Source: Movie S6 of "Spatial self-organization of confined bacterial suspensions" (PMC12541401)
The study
The authors sandwich droplets of swimming Escherichia coli (strain W3110) between two flat glass plates 130 µm apart, at 30 °C. The glass does not let oxygen through, so oxygen enters the liquid only at the air-liquid interface around the droplet's perimeter. Cells are normally suspended in a motility buffer without nutrients, so they do not proliferate. The authors study how oxygen supply, oxygen uptake by the cells and swimming relate to one another.

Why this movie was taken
It is a high-magnification view of individual cells near the air-liquid interface. All cells constitutively express green fluorescent protein, shown here in greyscale (bright = cells); oxygen is not shown. Single panel: a confocal optical section in the middle of the channel. The droplet has a radius of 1.4 mm and started uniformly mixed at 10^10 cells/mL. The dark strip at the right appears to be outside the droplet (inferred from the frames). The printed clock runs from 0 to 897 s, about 3 s per frame (calculated). No scale bar is visible.

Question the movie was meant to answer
Does the distribution of swimming cells near the air-liquid interface change over time, and if so, how and where?

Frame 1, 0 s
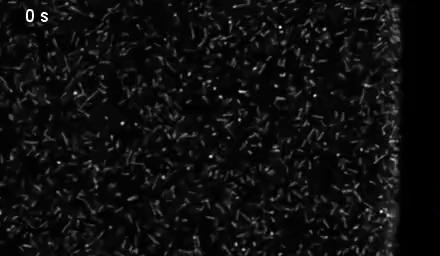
Each short rod is one E. coli cell, filled with its own GFP. Flagellar motors driven by the proton motive force propel these cells. With no nutrients in the usual motility buffer, that force probably rests on respiration of internal reserves, so swimming should depend on oxygen. Oxygen enters only across the air-liquid interface, here the edge bordering the dark strip, and cells next to it can consume it before it diffuses inward. From other work, 10^10 cells/mL can exhaust dissolved oxygen within tens of seconds or so. E. coli also senses oxygen and energy state through Aer and Tsr, which bias tumbling and so steer cells along gradients. The experiment asks whether supply, uptake and swimming together rearrange the population without growth.

At 0 s the suspension is still close to mixed: cells lie throughout the interior, pointing in all directions, with only small irregular gaps. Compact bright spots are probably rods seen end-on. Cells are already denser in a thin layer against the interface, perhaps because swimmers are trapped there or aerotaxis has begun, although a curved meniscus could contribute. GFP marks cell position, not oxygen or motor activity, so one frame cannot show who is swimming.

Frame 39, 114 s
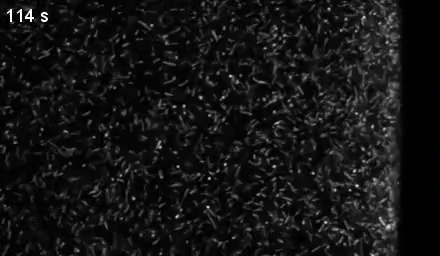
The cells are accumulating at the oxygen source: the thin layer along the air-liquid interface has thickened into a band several cell lengths deep, where rods overlap and density falls off inward. The build-up is steady. By 114 s the GFP signal has nearly doubled within about six cell lengths of the interface but has risen only slightly in the interior. A single frame at 21 s showing dense, uniform rods matches neither neighbour and is not a population event. Division is far too slow to add these cells, so they must have come from the interior or from neighbouring planes.

Aerotaxis is the likely driver: respiring cells probably steepen the oxygen gradient, and Aer and Tsr would then prolong runs up it. Trapping of swimmers at the interface, or flow driven by edge evaporation, could contribute. A fixed meniscus alone cannot explain the growing band, which weakens that earlier alternative. More rods are visible, so brighter GFP per cell isn't the explanation either.

Interior cells remain plentiful and variously oriented, with no depletion zone. Their pattern is completely reshuffled from one 3 s step to the next, and no common shift restores it. In a companion droplet, motionless core cells keep much of their pattern over 3 s, while cells in the outer swimming zone do not. Most cells across this view are therefore probably swimming, although stirring by swimmers could carry passive cells too.

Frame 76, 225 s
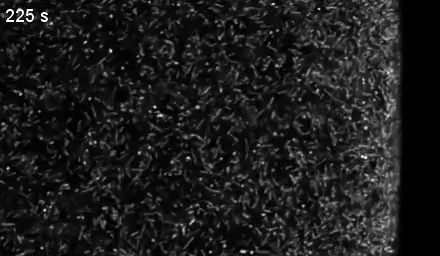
The cells keep building the accumulation at the oxygen source, gradually rather than in a burst. The GFP signal three to six cell lengths from the interface rises by about half between 114 and 225 s, and by the end crowded, overlapping rods grade inward over many cell lengths. The cells do not collapse into a single layer at the edge, so trapping at the interface alone explains this poorly. Aerotactic drift opposed by run-and-tumble spreading would produce such a graded band, though slow flow remains possible.

The interior also gains cells instead of being emptied: its rods become more numerous and its GFP signal rises by roughly a third. Rearranging the cells already in view could not raise the band and the interior together, so cells must be entering from deeper in the droplet or from other planes. Judging from typical rod length, the view probably covers only about the outermost 100 µm. Oxygen may reach much of this region, in which case the boundary of motility could lie out of view.

Some curved streaks exceed a typical rod's length; they may be swimmers moving during the scan or simply longer cells.

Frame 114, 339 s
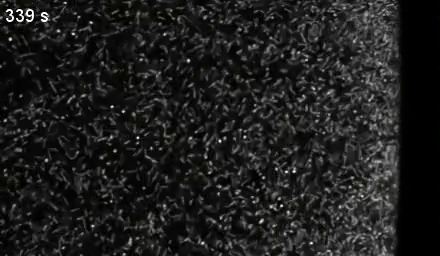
The band at the oxygen source is held and widens only slightly from 225 to 339 s, mainly as a broader shoulder of crowded rods on its inner side. The GFP signal gains only about a tenth in the shoulder and in the interior alike, so the rapid first phase of accumulation has slowed to near a plateau. The cells within the band are not frozen in place: dense patches and gaps appear at different positions along the interface. Swimming or local stirring by crowded swimmers would explain this, though a slow underlying drift is not excluded. The rods show no measurable alignment with neighbours more than about a cell length away, so this stirring need not be organised into ordered groups.

From other work, run-and-tumble swimmers spread over about 100 µm in roughly a minute. The distribution in view should therefore be near a balance between aerotactic drift and spreading, with slow growth fed by cells from deeper in the droplet. That supply could be limited if oxygen-starved cells there barely swim, but this is a guess. The interior of the view remains well populated, so no boundary of motility can be located here.

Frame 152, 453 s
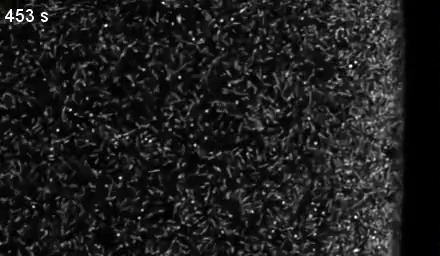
The cells hold the band at the oxygen source with little net change from 339 to 453 s. Crowded rods still grade into a well-populated interior, and differences in band depth are no larger than the variation between neighbouring moments. This supports the near-balance proposed earlier between outward aerotactic drift and run-and-tumble spreading. Individual rods and gaps keep rearranging inside and outside the band, so it is not a static deposit.

The band probably also limits itself: crowded cells take up more oxygen near its entry point, leaving less to diffuse inward. With uptake rates typical of other work, oxygen would penetrate a few hundred micrometres at the starting density, and less as cells crowd. That exceeds the roughly 100 µm probably in view, so the interior cells here may still respire and swim.

From about 435 s the faint light at the edge spreads a micrometre or two outward, leaving a dim, poorly resolved margin beyond the rods. It is probably out-of-focus light from cells along the curved meniscus rather than a cell-free zone, and it suggests that the meniscus or the focal plane has begun to shift.

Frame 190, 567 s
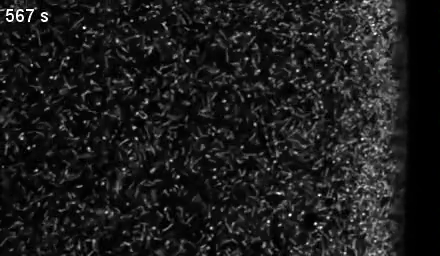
The cells maintain the band at the oxygen source, but it becomes more compact from 453 to 567 s. The layer next to the interface keeps its density, while rods thin slightly from its inner shoulder and from the interior, where the GFP signal falls by roughly a tenth. Brief thinning near 492 and 528 s is no more than the usual variation between moments. By 567 s packed cells therefore stand out more clearly from a sparser interior.

The cause is not visible. Crowded cells may be consuming more of the oxygen at its entry point, which would confine the steepest part of the gradient to the edge, or fewer cells may be arriving from deeper in the droplet. A focal shift could also lower the count, because the dim margin has widened since 453 s.

Many cells in the band now show short, overlapping profiles, while longer rods remain distinct inside. Probably more of the crowded cells are tilted across the optical plane, but overlap could give the same look. Interior cells stay plentiful and keep rearranging, without a visible motility boundary.

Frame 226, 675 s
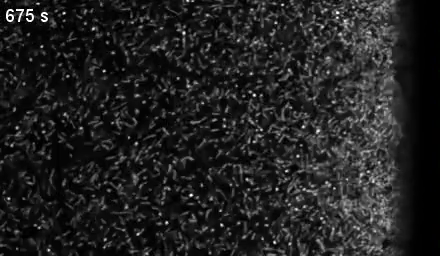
The cells resume accumulating at the oxygen source: after the compact state at 567 s, the band deepens almost steadily to 675 s. The GFP signal rises by about a quarter three to six cell lengths from the interface and by more than a third just inside that, with a smaller rise in the interior. The fall-off in density thereby reaches from about five to about seven cell lengths inward. Differences between 585, 603 and 621 s are the usual variation around this rise. Rods also become more numerous and the band gains relative to the interior, so brighter imaging alone is not the explanation.

This looks like a second phase of net inward supply, which aerotactic drift holds near the interface. In a companion droplet, the outer swimming zone widens into the motionless core over a similar period, so cells newly reached by oxygen probably join the swimmers here too. This movie does not show that source.

In other work, E. coli of this strain begins to swim collectively near a 1% cell volume fraction, about 10^10 cells/mL, and swirling weakens its climb up gradients (PMC6877613). Collective stirring could thus broaden the shoulder, but the rods here show no measurable alignment beyond immediate neighbours.

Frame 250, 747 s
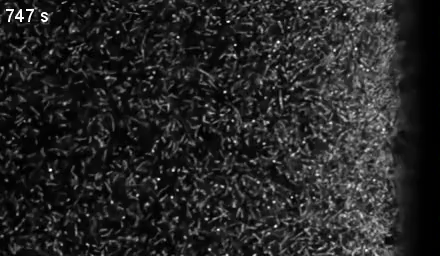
The cells continue the second phase of accumulation at the oxygen source through 747 s. The inner edge looks tighter or looser from one moment to the next, but these changes ride on a steady rise: the GFP signal gains roughly a sixth in the shoulder of the band and a similar fraction in the interior. Crowding now grades inward over about eight cell lengths. The uneven inner edge at 699 s is within the normal patchiness along the interface.

The interior gains together with the band, so the cells cannot simply be moving outward within this view. More swimmers are probably entering from deeper in the droplet, and aerotactic drift keeps the excess greatest near the air. Uniform evaporative flow toward the edge remains possible but would not readily explain the continual reshuffling of rods.

If swimming sustains this exchange, the cells near the interface still have enough reserves to respire without nutrients. Mature GFP fluoresces without oxygen, so rod brightness cannot show whether they respire or swim.

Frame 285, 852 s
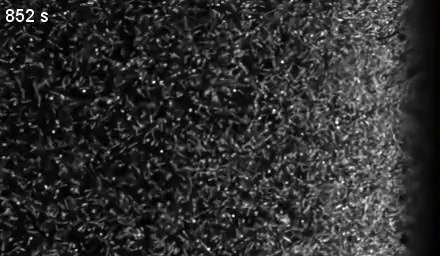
The cells keep accumulating at the oxygen source, and the band both deepens and widens from 747 to 852 s. The GFP signal rises by a further fifth in the shoulder and by about a sixth in the interior, and crowding grades inward over about nine or ten cell lengths. The weak look at 834 s is a brief dip. The very bright outermost layer at 852 s is a sharp peak on the rising trend, accompanied by more light in the dim margin, so a focal or meniscus shift probably exaggerates it.

The outermost rods do not retreat inward, so a shrinking droplet sweeping cells together is unlikely. Evaporative flow toward a pinned edge remains possible.

Gaps and dense patches keep rearranging, and the band has not hardened into a packed deposit after 14 minutes. Cells near the interface therefore probably still respire and swim. Aerotactic drift still gains slightly over tumbling and stirring, or continued arrival from deeper in the droplet keeps feeding the band. The plentiful interior cells reveal no motility boundary. In a companion droplet it lies about 200 µm from the interface, which would be outside this view.

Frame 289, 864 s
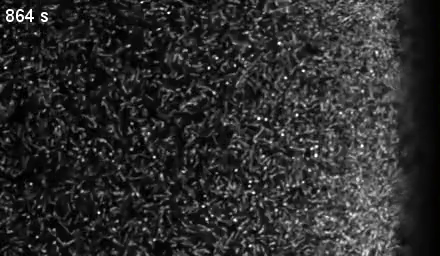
The cells keep the deep accumulation at the oxygen source over these 12 s. The brightest layer against the interface falls back from its 852 s peak by about a tenth, while density farther in hardly changes. That peak was therefore largely a passing event at the edge, but the broader gain across the shoulder remains, well above its level at 834 s.

The turnover is informative: neither in the band nor in the interior can the pattern of rods be matched from one 3 s step to the next, and no common shift is evident. Brownian motion should move a non-swimming cell only a micrometre or two in 3 s, whereas E. coli typically swims tens of micrometres. Smooth evaporative drift therefore explains the reshuffling poorly. Swimming is more likely across the whole view, as it was earlier, which suggests that oxygen still reaches the interior cells here. Stirring could also carry non-motile cells through the thin optical section, so individual motility remains unproven.

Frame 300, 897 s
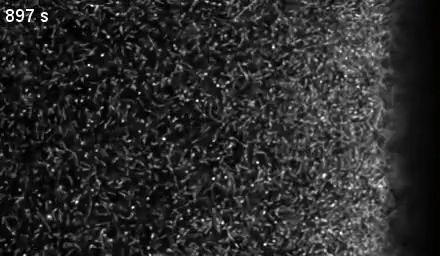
The cells end the movie holding the deepest accumulation seen at the oxygen source, without further thickening from 864 to 897 s. Crowded rods still grade into a populated interior, and both levels stay flat while individual gaps and patches rearrange. The rods are not measurably aligned beyond immediate neighbours, so this turnover points to swimming without showing that it is collective.

The outermost rods lie at most a cell length further inward by the end, and the layer at the edge dims. The outer limit of resolved rods has varied this much before, so a small change of meniscus or focus is likely, and it is too small to explain a band many cells deep.

Overall, the cells changed from a nearly mixed suspension to a graded band in the first four minutes, paused for several minutes with a slight tightening, then accumulated again from about 570 s until about 850 s. Aerotaxis up a gradient steepened by their own respiration, opposed by tumbling and stirring and fed from outside the view, remains the likeliest cause. Without oxygen measurements or cell tracks, the gradient and any deeper motility boundary remain inferred.

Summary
Swimming E. coli use oxygen that enters only at the air-liquid interface, so their respiration probably creates the gradient that then guides them. At 0 s the cells are nearly mixed, apart from a thin layer at the interface. They then accumulate in two phases. The band builds steadily until about 225 s, too fast for division to explain. It levels off, and tightens slightly up to 567 s. It then grows again until about 850 s and holds to 897 s. Density falls to half over about one or two cell lengths at first, about five at 225 s and about ten at the end. The interior gains rods as well.

Aerotactic drift, probably through Aer and Tsr, opposed by tumbling and stirring, would give this graded, constantly rearranging band. Its crowded cells probably also consume much of the incoming oxygen, limiting what passes inward. Oxygen, swimming tracks and any deeper motility boundary were not seen.

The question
Yes: the distribution changes. Cells accumulate against the air-liquid interface, and their density falls off gradually inward. Three to six cell lengths from the interface, the GFP signal is about 1.2 times that of the deep interior at the start, 2.4 times at 225-339 s and 3.3 times at the end. The 0, 225, 567 and 864 s frames show the start, the first band, the compact pause and the deepest band. The inner region never empties.

The movie answers when and where clearly for the region near the interface, but only partly for swimming cells. The rod pattern is lost within 3 s across the whole view, unlike that of motionless cells in a companion droplet, so swimming is likely. Still, GFP marks motile and non-motile cells alike, and the cause is inferred.

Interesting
1. The band and the interior gain cells together, with a pause between two phases. Cells must arrive from deeper in the droplet or other planes. In a companion droplet the swimming zone widens into a motionless core, so the second phase may be fed by cells that regain oxygen. I am confident of the two phases, less so about the source. Wider fields, z-stacks and photoconverted cells would test this.

2. The crowded cells rearrange continually but show no measurable alignment beyond immediate neighbours, although their starting density is near that at which this strain swims collectively in other work. There, swirling weakens chemotactic drift but hardly alters the spread of a small attractant (PMC6877613). Stirring may therefore limit the band without carrying much oxygen inward. My confidence is low. Fast imaging, tracer beads and non-motile mutants would separate swimming from flow.

3. A dim margin outside the outermost rods appears from about 435 s and spreads outward through the rest of the movie, while the resolved rods stay within about a cell length of the same line. The meniscus may be changing shape, or the focus shifting; either could alter counts at the edge. Volumetric imaging with a labelled liquid phase would tell.

